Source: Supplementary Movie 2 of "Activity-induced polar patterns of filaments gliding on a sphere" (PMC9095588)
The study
A cell-free gliding assay on a sphere. The authors enclose short actin filaments (typical length about 0.6 µm), biotinylated heavy meromyosin motors, streptavidin, ATP with a regeneration system, and the crowding polymer PEG inside giant lipid vesicles (mean radius about 18 µm). PEG pushes filaments onto the inner membrane, where membrane-bound motors can propel them. Proteins are from rabbit muscle; there are no cells.

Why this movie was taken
It is an example at the lowest actin concentration used, 100 nM, following what the authors call a stream (an elongated structure made of many filaments) on one vesicle. The only signal is actin labelled with Alexa Fluor 488 phalloidin, in false colour from dark purple (low) to yellow (high). Single panel; the matching figure is a z-projection of confocal stacks, so near and far sides of the sphere overlap. Printed clock, read as h:min:s, runs from 0 to 52 min 3 s over 46 frames, about 69 s apart if evenly spaced. Scale bar 10 µm.

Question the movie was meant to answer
How does a stream behave over time on the inner surface of a vesicle?

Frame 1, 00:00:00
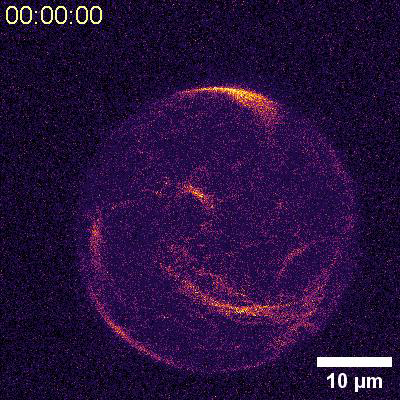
Actin filaments about 0.6 µm long are gliding cargo here, confined to the inside of a closed sphere. Heavy meromyosin, the two-headed motor fragment of muscle myosin, is held on the membrane through biotin and streptavidin. In gliding assays its heads hydrolyse ATP and step toward a filament's barbed end, so an anchored motor drives the filament forward with its pointed end leading. PEG presses filaments against the membrane by depletion and also favours side-by-side contact, so colliding filaments can align and travel together. Phalloidin labels and stabilises them, so changes in signal should mostly mean redistribution rather than growth or disassembly. The experiment asks what such collective motion does on a surface with no edges, where a moving stream must keep turning and can meet itself.

The filaments are already organised at time zero. Actin is concentrated in curved bands, including a long arc across the lower half and others along the rim, with little between them on this vesicle about 38 µm across. The arc is tens of filament lengths long, so it must contain many filaments. Rim brightness is partly inflated by viewing the membrane edge-on. One frame cannot show movement or polarity, nor whether these bands form one stream or several.

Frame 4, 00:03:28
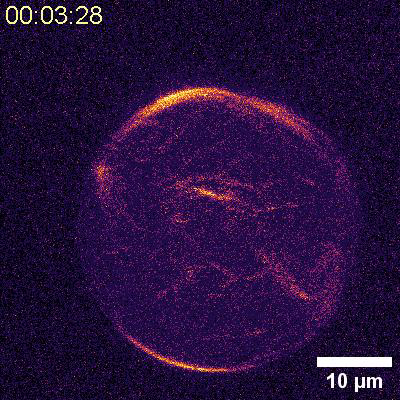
The filaments are being driven collectively along the membrane, and the pattern is remodelling within minutes. The band at the top of the vesicle pushes its front about 10 µm along the rim toward the left in successive frames, roughly 0.05 µm/s, while its rear stretches and is joined by actin that appeared along the upper right. Muscle HMM on glass typically moves filaments at micrometres per second; motors slipping in a fluid membrane could slow this, although a band's displacement need not equal its filaments' speed.

The lower rim band slides in the same rotational sense, but the patch on the left rim climbs the other way, toward the advancing front. There is therefore no single circulation yet. The long lower arc shortens and then breaks into faint strands, with a new strand later appearing near the lower right. Its filaments probably dispersed or joined other bands, since phalloidin makes disassembly unlikely. A short central bundle stays nearly in place but changes tilt, perhaps because it is trapped or continually replenished.

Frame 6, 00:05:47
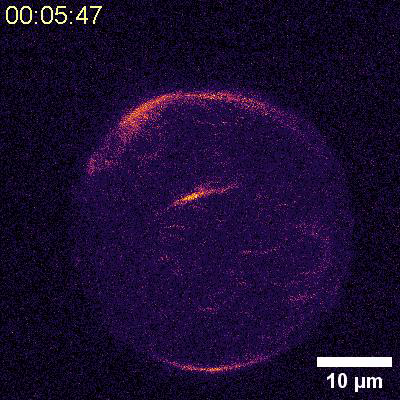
The two opposing actin groups on the left meet, and the encounter seems to halt or divert them rather than merge them into a stable stream. By 4:37 the top band's front has reached the left patch, making one continuous arc that hooks inward from the rim. A minute later the patch has climbed little further, and the band's dense part has stalled on the rim and spread slightly inward from it. In gliding assays, filaments meeting nearly head-on may cross, stall or turn; here motors are probably steering some onto the vesicle face, though the projection cannot show which side. The junction also looks thin and faint at 5:47, but the whole vesicle is about a quarter dimmer in that frame, including rim bands far from the meeting point. This faintness therefore cannot be read as filaments leaving.

The central bundle swings through roughly 40 degrees with little net travel, and its brief fork at 4:37 favours filaments joining or leaving over a rigid, trapped rod. The lower rim band keeps sliding the same way, by about 5 µm. The lower-right strand has broken into faint wisps, although the dim frame exaggerates its loss.

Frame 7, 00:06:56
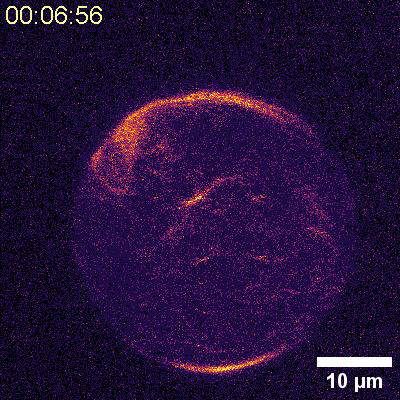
The stream is turning rather than stopping. Motors now carry actin off the left rim onto the vesicle face, where the dense head of the top band splays into two limbs joined by a faint curved edge about 7 µm beyond where it spread before. This corrects my earlier "stalled": the front was deflected and fanned out. Filaments diverging after the encounter would produce this, as would gliding filaments curling back on themselves; the opposing patch may supply the outer limb, and overlapping sides of the sphere could make the loop look more closed than it is.

Behind the head, the band stays continuous over the top. The lower band slides another 2 µm or so in the same sense. Both look brighter, but much of the vesicle does too, so I would not read this as recruitment alone. The central bundle tilts further and bends, with a faint strand below its lower end, consistent with filaments joining or leaving there.

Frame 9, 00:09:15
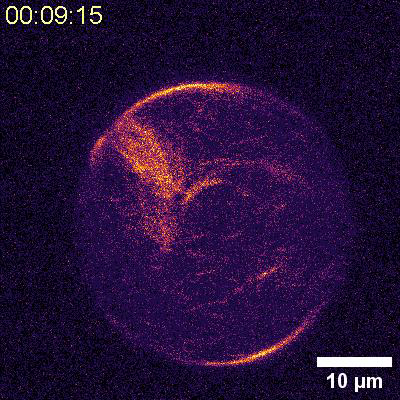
The deflected stream now travels as one cohesive body. Motors carry its front about 9 µm from the left rim across the vesicle face (roughly 0.065 µm/s in projection), while its rear retreats about 5–6 µm along the upper rim (0.04 µm/s). With both ends advancing in the same sense, the actin is moving rather than simply spreading, which favours filaments mostly sharing one polarity; the faster front means that it also lengthens. The earlier loop has given way to a broad ribbon about 5 µm wide, so I now think curling back was less likely than a temporary splay. Its sparse leading tip suggests that some filaments run ahead or diverge from the dense body.

A thin thread briefly links the front to the central bundle, then the dense ribbon reaches the bundle's end. They may be exchanging filaments, or overlapping on opposite sides. The left-rim patch remains separate, climbing only about 2 µm, so the encounter did not absorb it. The lower rim band slides another 5 µm or so in its original sense.

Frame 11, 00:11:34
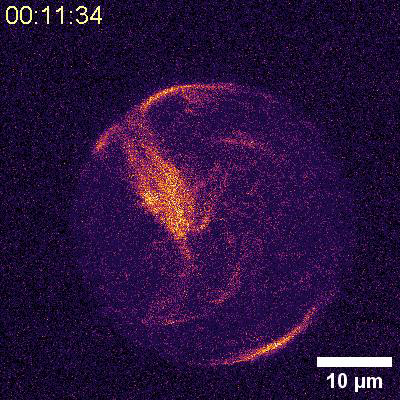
The stream is losing its leading filaments while the dense body lags behind. The sparse tip runs on toward the lower part of the vesicle at about 0.07 µm/s, but the dense front advances only about 4 µm and then 1 µm. A narrow neck forms between them and thins to a strand ending in a faint, splayed patch. So "one cohesive body" was too strong: alignment by collisions and PEG-driven crowding holds the dense ribbon but probably fails among the sparse leaders. The crosswise strand near that patch may be a separate bundle that they overlie.

Motors keep drawing actin off the upper rim, where the dense tail shortens, so the slowing front probably accumulates filaments; the ribbon is now broader and tapers to a point. The central bundle steepens and shifts with the front, then fades into a hooked edge beside it. That favours contact over chance overlap, though not proof of merging. The left-rim patch climbs about 2 µm, nearly to the ribbon's base, and the lower rim band slides about 3 µm.

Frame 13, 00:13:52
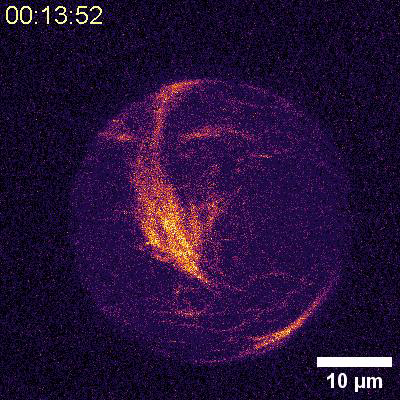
The dense stream keeps moving and tightens at its head, so the slowing I noted earlier was temporary. Motors carry its front about 6–7 µm further across the vesicle face (roughly 0.05 µm/s in projection), while its tail withdraws only about 1–4 µm along the upper rim. The connecting tail narrows and shifts inward, as though later filaments no longer follow exactly the same track, and the stream is again lengthening.

Inside the head, filaments lie in several near-parallel bundles that converge on a pointed tip. The side limb, first a hook against the flank, opens into a backward-facing fork. With the stream moving tip-first, this probably marks filaments joining at a shallow angle, though outflow or overlap would look similar. The leaders ahead scatter into faint crosswise strands.

The left-rim patch turns off the rim toward the stream's flank; joining and crossing cannot be distinguished here. A separate upper arc also extends about 5 µm toward the tail. The lower rim band slides about 2 µm by 12:43, then almost stops.

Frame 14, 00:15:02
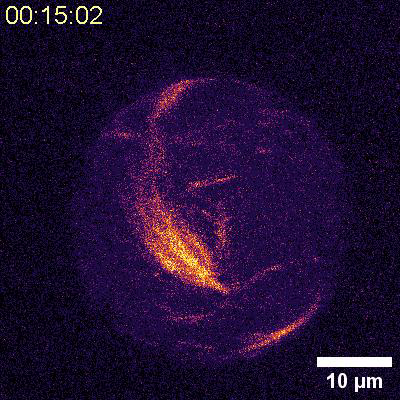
The stream's head pulls ahead of its tail while gathering in filaments at its flank. Motors carry its pointed tip and its dense core about 3–3.5 µm further (0.05 µm/s in projection), and the bundles compact into a spindle. Most of the side limb now lies against that flank, leaving one faint strand outside. This strengthens the case for joining at a shallow angle, with collisions and PEG-driven crowding favouring alignment.

The tail withdraws only about 1 µm along the upper rim and thickens at its bend, while the neck between it and the head loses roughly half its signal. The whole frame is only about a tenth dimmer, so most of this thinning is real. Filaments there are probably leaving faster than the rear resupplies them, so the stream is stretching rather than moving as a rigid unit.

Ahead, the tip meets a thin strand bending toward the right rim, perhaps a path taken by its leaders. A straight bundle now lies about 6 µm below the former upper arc; gliding along filament axes does not readily explain such a sideways shift, so it may be a different bundle. The lower rim band no longer advances.

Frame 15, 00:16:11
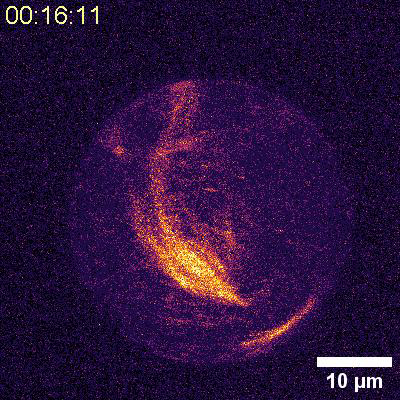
Motors are feeding the stream's rear into its body, so the thin neck refills instead of breaking. The dense patch at the upper rim spreads into a fainter, wider fan, while the neck below it narrows and brightens. My reading that supply from the rear was failing now looks temporary: filaments probably arrive in pulses. The tip advances about 3 µm, near 0.045 µm/s in projection, and the head stays a tapered spindle.

A faint side branch now meets the neck at an angle, while the straight bundle near the centre has gone. The bundle may have been captured, but its path was not seen; overlap or filaments leaving the stream could look the same. Behind the head, the body divides into an inner and an outer strand, so the stream is probably several aligned tracks converging forward.

The strand ahead of the tip has mostly dispersed. The lower rim band sharpens and shifts slightly inward but still does not advance, so its pause, which began before 13:52, continues.

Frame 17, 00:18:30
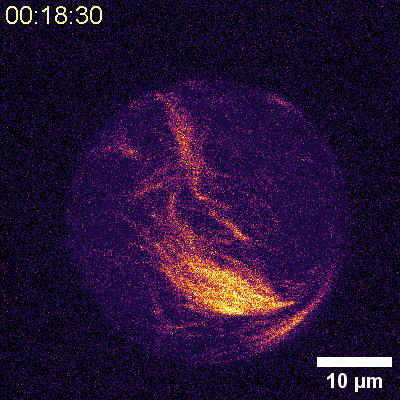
The stream separates into a leading mass and a trailing remnant, so my earlier reading that the neck was refilling held only briefly. The neck is still thick at 17:21, but by 18:30 only a short, faint spur remains behind the body. Actin still coming off the upper rim now bends onto an inner track and ends in a thin strand. Filaments probably follow those just ahead through collisions and crowding, so a gap or a crossing group could let later ones be steered away. Faint strands do cross at the break, but the projection cannot show whether they touch.

Motors carry the tip about 6 µm, and the dense head broadens to roughly 6–7 µm. Its path curves toward horizontal, partly as expected for a track on a sphere. The lower rim band resumes sliding, its front climbing about 5 µm along the right rim while its rear splays. Only about 2 µm in projection now separates it from the tip; neither merging nor deflection is visible yet.

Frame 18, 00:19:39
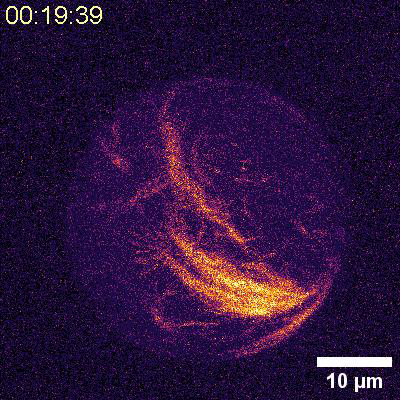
The leading mass is still being propelled as a unit, and its tip now bends up alongside the lower rim band, closing the 2 µm gap. Motors carry the tip about 3 µm (0.04 µm/s in projection). It turns toward the band's direction of travel, as expected if shallow-angle contact aligns filaments, although the sphere's curvature could also bend the path and a dark seam still separates most of the two. Merging is therefore not established.

The mass's diffuse rear resolves into two tails with a sparse cleft between them, and the short spur has almost gone. Filaments are probably sorting into parallel tracks, with fine strands splaying from the outer tail.

Behind it, the trailing actin straightens its kink into a continuous curve roughly parallel to the mass, so "remnant" undersold it: it is a second, thinner stream. Yet its front stays put while actin thins at the upper rim. Filaments may be leaving that end as fast as they arrive, perhaps through the faint wisps toward the main stream.

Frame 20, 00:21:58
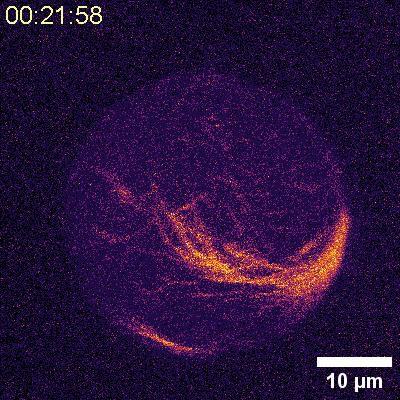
The separated actin may be becoming one extended stream again, but the step that shows it is too large to be gliding alone. At first, motors carry the leading tip only about 2 µm while the trailing stream kinks and breaks into segments, the foremost close to the main mass's flank. Then, within one frame interval, the front climbs the right rim and the upper vesicle nearly empties. Parallel strands now converge from left of centre into the dense front, making an arc roughly 30 µm long.

Much of the pattern turns together in that interval. The dense stream, the lower rim band and the left patch all shift by about 16–20 degrees in the same sense, some 6 µm at the rim, whereas the previous step turned hardly at all. The vesicle itself probably rolled, or more time passed than the clock shows; either way, this shift is not a motor speed. A simple turn does not explain everything, because the trailing actin has also left the upper vesicle, so shallow contacts may still have fed it into the main mass. That rejoining was not seen.

The seam with the lower rim band has gone, so capture of that band is possible, as is overlap after the turn. The lower-left rim arc that appears may be the earlier faint hook carried edge-on, rather than newly recruited filaments.

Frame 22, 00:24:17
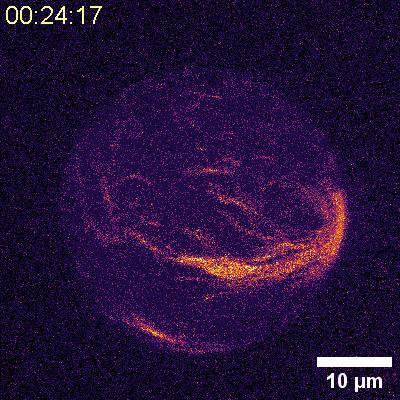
The rejoined stream persists and compacts as motors draw its rear forward. Its parallel strands, separated by dark clefts at 21:58, narrow into a spindle below the vesicle centre, leaving only a thin slit toward the right rim. Collisions and PEG-driven crowding would favour this zipping together. The dense rear shifts about 6 µm, leaving a thin tail of stragglers.

The front gains only about 3 µm up the right rim (roughly 0.02 µm/s in projection) and does not keep last interval's apparent pace. Faint actin spreads inward from it, so filaments may be fanning out or passing around the sphere's edge, where movement in depth is hidden.

Two faint strands now slope from the centre into the stream's inner flank. They could be feeding in or peeling away; their direction is not resolved. The lower-left rim arc shifts only 1–2 µm, little more than the vesicle itself, so directed gliding there is unclear.

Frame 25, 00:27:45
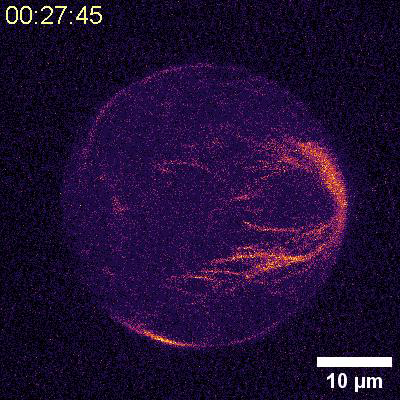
The stream is curling back across the vesicle while its rear loosens. Motors carry the dense front about 8 µm up and around the right rim (0.04 µm/s in projection), so the slower pace at 24:17 was temporary or partly hidden by the sphere's edge. The front then bends onto the vesicle face and splays into fine strands pointing toward the centre. The filaments have now turned from rightward to leftward travel. On a sphere, even a straight track would project as a curve, so active turning need not be involved.

The dense rear follows by roughly 6 µm, but frays from a spindle into several near-parallel strands, with a narrow neck linking it to the rim arc. So the zipping was reversible, and PEG-driven crowding probably holds these filaments only weakly.

A sloping inner strand swings progressively alongside the flank, favouring joining over peeling away, if it is the same strand. The lower-left rim arc again shifts only 1–2 µm.

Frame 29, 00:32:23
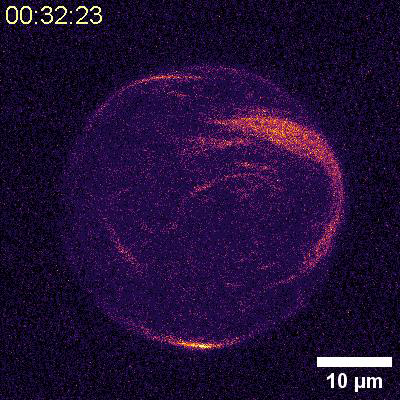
The stream completes its turn and gathers into a dense head, now travelling back across the upper vesicle. Motors carry the dense front about 9 µm from the right rim (roughly 0.03 µm/s in projection), while the frayed rear slides about 11 µm onto that rim and dims. Filaments seem to feed forward faster than they leave, so the head broadens to about 5 µm behind a pointed tip and the rear narrows. Loose strands trailing at 27:45 were therefore mostly stragglers rather than lost actin.

Inside the turn, faint curved strands lie roughly parallel to the head; they may be splayed leaders, though opposite sides overlap.

The lower-left rim arc advances steadily by about 5 µm along the bottom, so directed gliding is now likely. An upper-left rim arc brightens and glides the opposite way, toward the approaching head; simple in-plane vesicle rotation cannot explain both. They remain about 6 µm apart, with no encounter yet.

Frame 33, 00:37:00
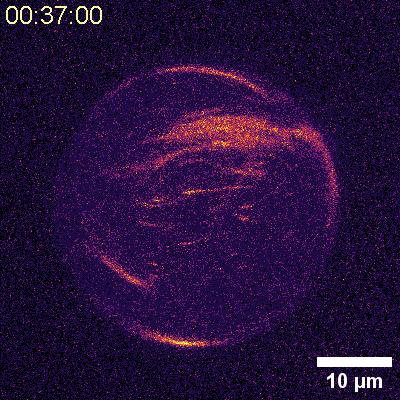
Motors carry the stream further across the upper vesicle, now as a broad body with a separate leading limb. Its tip advances about 8 µm, roughly 0.03 µm/s after allowing for slight vesicle drift, and its rear retreats a similar 8–10 µm up the right rim. Shared polarity therefore still dominates, although the join between the rim tail and the body narrows. The strand along the inner flank extends ahead of the body yet remains attached behind. It is probably a group of leaders diverging at a shallow angle, which weak PEG-driven crowding does not pull back.

The upper rim arc glides about 9–10 µm the opposite way and passes alongside the body, about 5 µm from it in projection. The expected encounter has not happened: opposing groups can share the sphere on separate tracks.

The lower-left strand brightens and slides about 5 µm along its axis. The bottom arc shifts slightly backward, mostly with the vesicle, so my inference of steady gliding there no longer holds.

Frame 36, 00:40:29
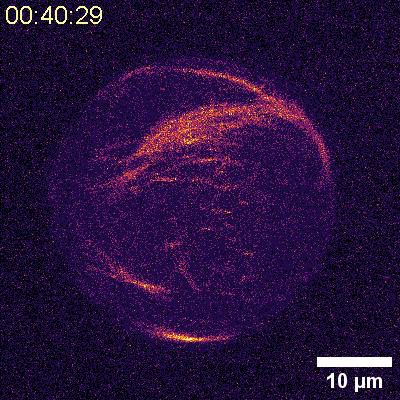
Motors keep drawing the stream around the vesicle, and its two ends move at similar rates while the body bends. The rear withdraws about 3–5 µm up the right rim, and the dense front gains about 4–5 µm (both roughly 0.02 µm/s in projection), curving down toward the left rim. Both ends are slower than in the previous interval, although foreshortening near the sphere's edge may hide part of the front's travel.

The body turns nearly parallel to the leading limb, narrowing the gap between them. The divergence I described is therefore at least partly reversible, probably as shallow-angle contacts realign the filaments.

The upper rim arc extends rightward until it joins or overlaps the stream's tail in a Y-shaped junction. The encounter I thought had been avoided was only delayed. Their apparent directions oppose, so filaments may cross or be turned; the projection cannot establish merging, and the stream has not visibly stalled.

The lower-left strand slides another 2–3 µm along its axis as its rear frays, whereas the bottom arc barely changes.

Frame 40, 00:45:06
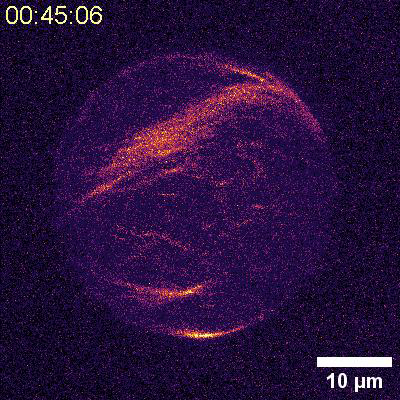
Motors keep the stream moving despite the opposing arc at its tail, so the meeting does not block it. The rear withdraws another 5 µm or so up the right rim while the limb's tip gains 4–5 µm toward the left rim (about 0.02 µm/s in projection). The ends still move at similar rates, and the bent body straightens.

The upper arc drains from behind, its rear retreating roughly 12 µm toward the junction. Its filaments first splay, then run beside the tail across a dark gap before converging again. No lengthening band emerges down the right rim, so they were probably turned into the stream, scattered or carried onto another face; simple crossing in bulk looks less likely.

The leading limb closes most of its gap with the body, supporting realignment. Its trailing strands briefly curl into a hairpin, then disperse, as expected of sparse filaments with few neighbours. The lower-left strand glides about 5 µm and its front bends upward, and the bottom arc creeps about 2 µm in the stream's original rotational sense.

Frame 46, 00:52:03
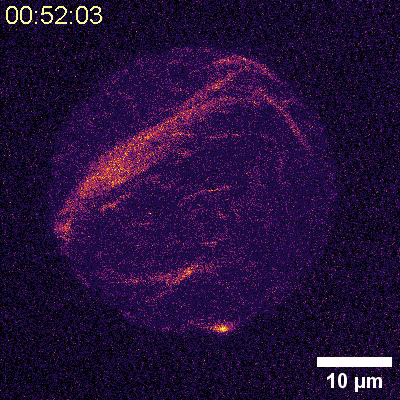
Motors carry the stream's bulk forward until it catches its own leaders. The dense body slides about 7–8 µm toward the left rim (roughly 0.02 µm/s in projection), while the tip gains about 5 µm and turns down along that rim. Body and limb now form one broad, tapering head, consistent with shallow-angle realignment, though foreshortening at the rim adds to the crowding.

The rear thins and opens into a fork. One strand leads to the upper arc; near the other, a narrow strand separates from the right rim and lengthens 5–6 µm down the vesicle face, opposite to the stream's travel. This weakens my claim that little of the arc crossed: some opposing filaments probably did pass through or beneath.

The lower-left strand bows, then straightens and frays. The bottom arc shrinks to a compact spot 2–3 µm further right, perhaps turning into depth. After 52 minutes, the stream still moves persistently but keeps exchanging filaments and reshaping, without settling into a stable ring.

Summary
Membrane-anchored heavy meromyosin uses ATP to propel short actin filaments. PEG holds them on the inner membrane and, with collisions, probably favours alignment. Filaments are stabilised by phalloidin, so most changes reflect transport.

At 0:00 actin already forms separate bands. The top band advances along the rim, meets an opposing patch at about 4:37 and turns onto the vesicle face. It becomes a dense ribbon by 9:15 and a tapered head by 13:52, and its rear separates by 18:30. Strands may rejoin it by 21:58, in an interval when much of the pattern also turns by about 20 degrees. The stream then rounds the right rim, re-forms a head at 32:23 and crosses the upper vesicle. An opposing arc reaches its tail by 40:29 without stopping it, and by 52:03 its front turns down the left rim. In projection, this is somewhat more than one circuit in a constant sense. Excluding 21:58, fronts moved at roughly 0.02–0.07 µm/s, with large fluctuations in shape and density. From 9:15 to 19:39 the dense tip averaged about 0.05 µm/s when its path is placed on the sphere.

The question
The movie answers partly. A stream persists and keeps travelling around the closed surface for 52 minutes, while continually changing shape. It splays and tightens (6:56–15:02), splits (18:30), perhaps rejoins (21:58), frays (27:45) and gathers again (32:23). It never settles into a closed ring, and separate groups, some moving oppositely, remain throughout. The persistence is clearest at 11:34, 18:30, 32:23 and 52:03, allowing for vesicle drift. Identity is least certain at 21:58: the step from the frame before is far larger than its neighbours, so the vesicle probably rolled or more time passed than the clock shows, and the rejoining was not seen. Projection overlap hides true contacts and speeds, filament polarity is not visible, and one vesicle cannot show what is typical.

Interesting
The stream seems to slow. Treating its motion as sliding over one face of the sphere, which allows for foreshortening, gives about 0.04 µm/s from 9:15 to about 31 min and about 0.02 µm/s afterwards. Confidence in slowing is moderate, since a long even band hides sliding along itself and the two faces overlap; confidence in any cause, such as motor loss, fuel decline or photodamage, is low. Track in three dimensions, vary illumination and add fresh ATP to leaky vesicles.

The stream survives encounters with opposing actin at 4:37 and 40:29, whereas its leaders scatter and later realign. Dense groups may resist deflection because neighbours restore alignment. Confidence is moderate for survival, low for cause. Mark a few filaments in a second colour, add pointed- or barbed-end labels, and vary PEG.

Rim bands do not move steadily. The lower band slides about 24 µm by 12:43, then stands still until about 16:11 while the main stream keeps moving. The bottom arc slips back after 33:32, then creeps about 7 µm forward from 38:10 to 52:03. From 40:29 it shrinks to a compact spot and loses about two-thirds of its signal. That argues against a trap gathering filaments; draining or turning into depth fits better, with low confidence. Faster three-dimensional imaging, with single-filament tracking, would show whether filaments pass through.

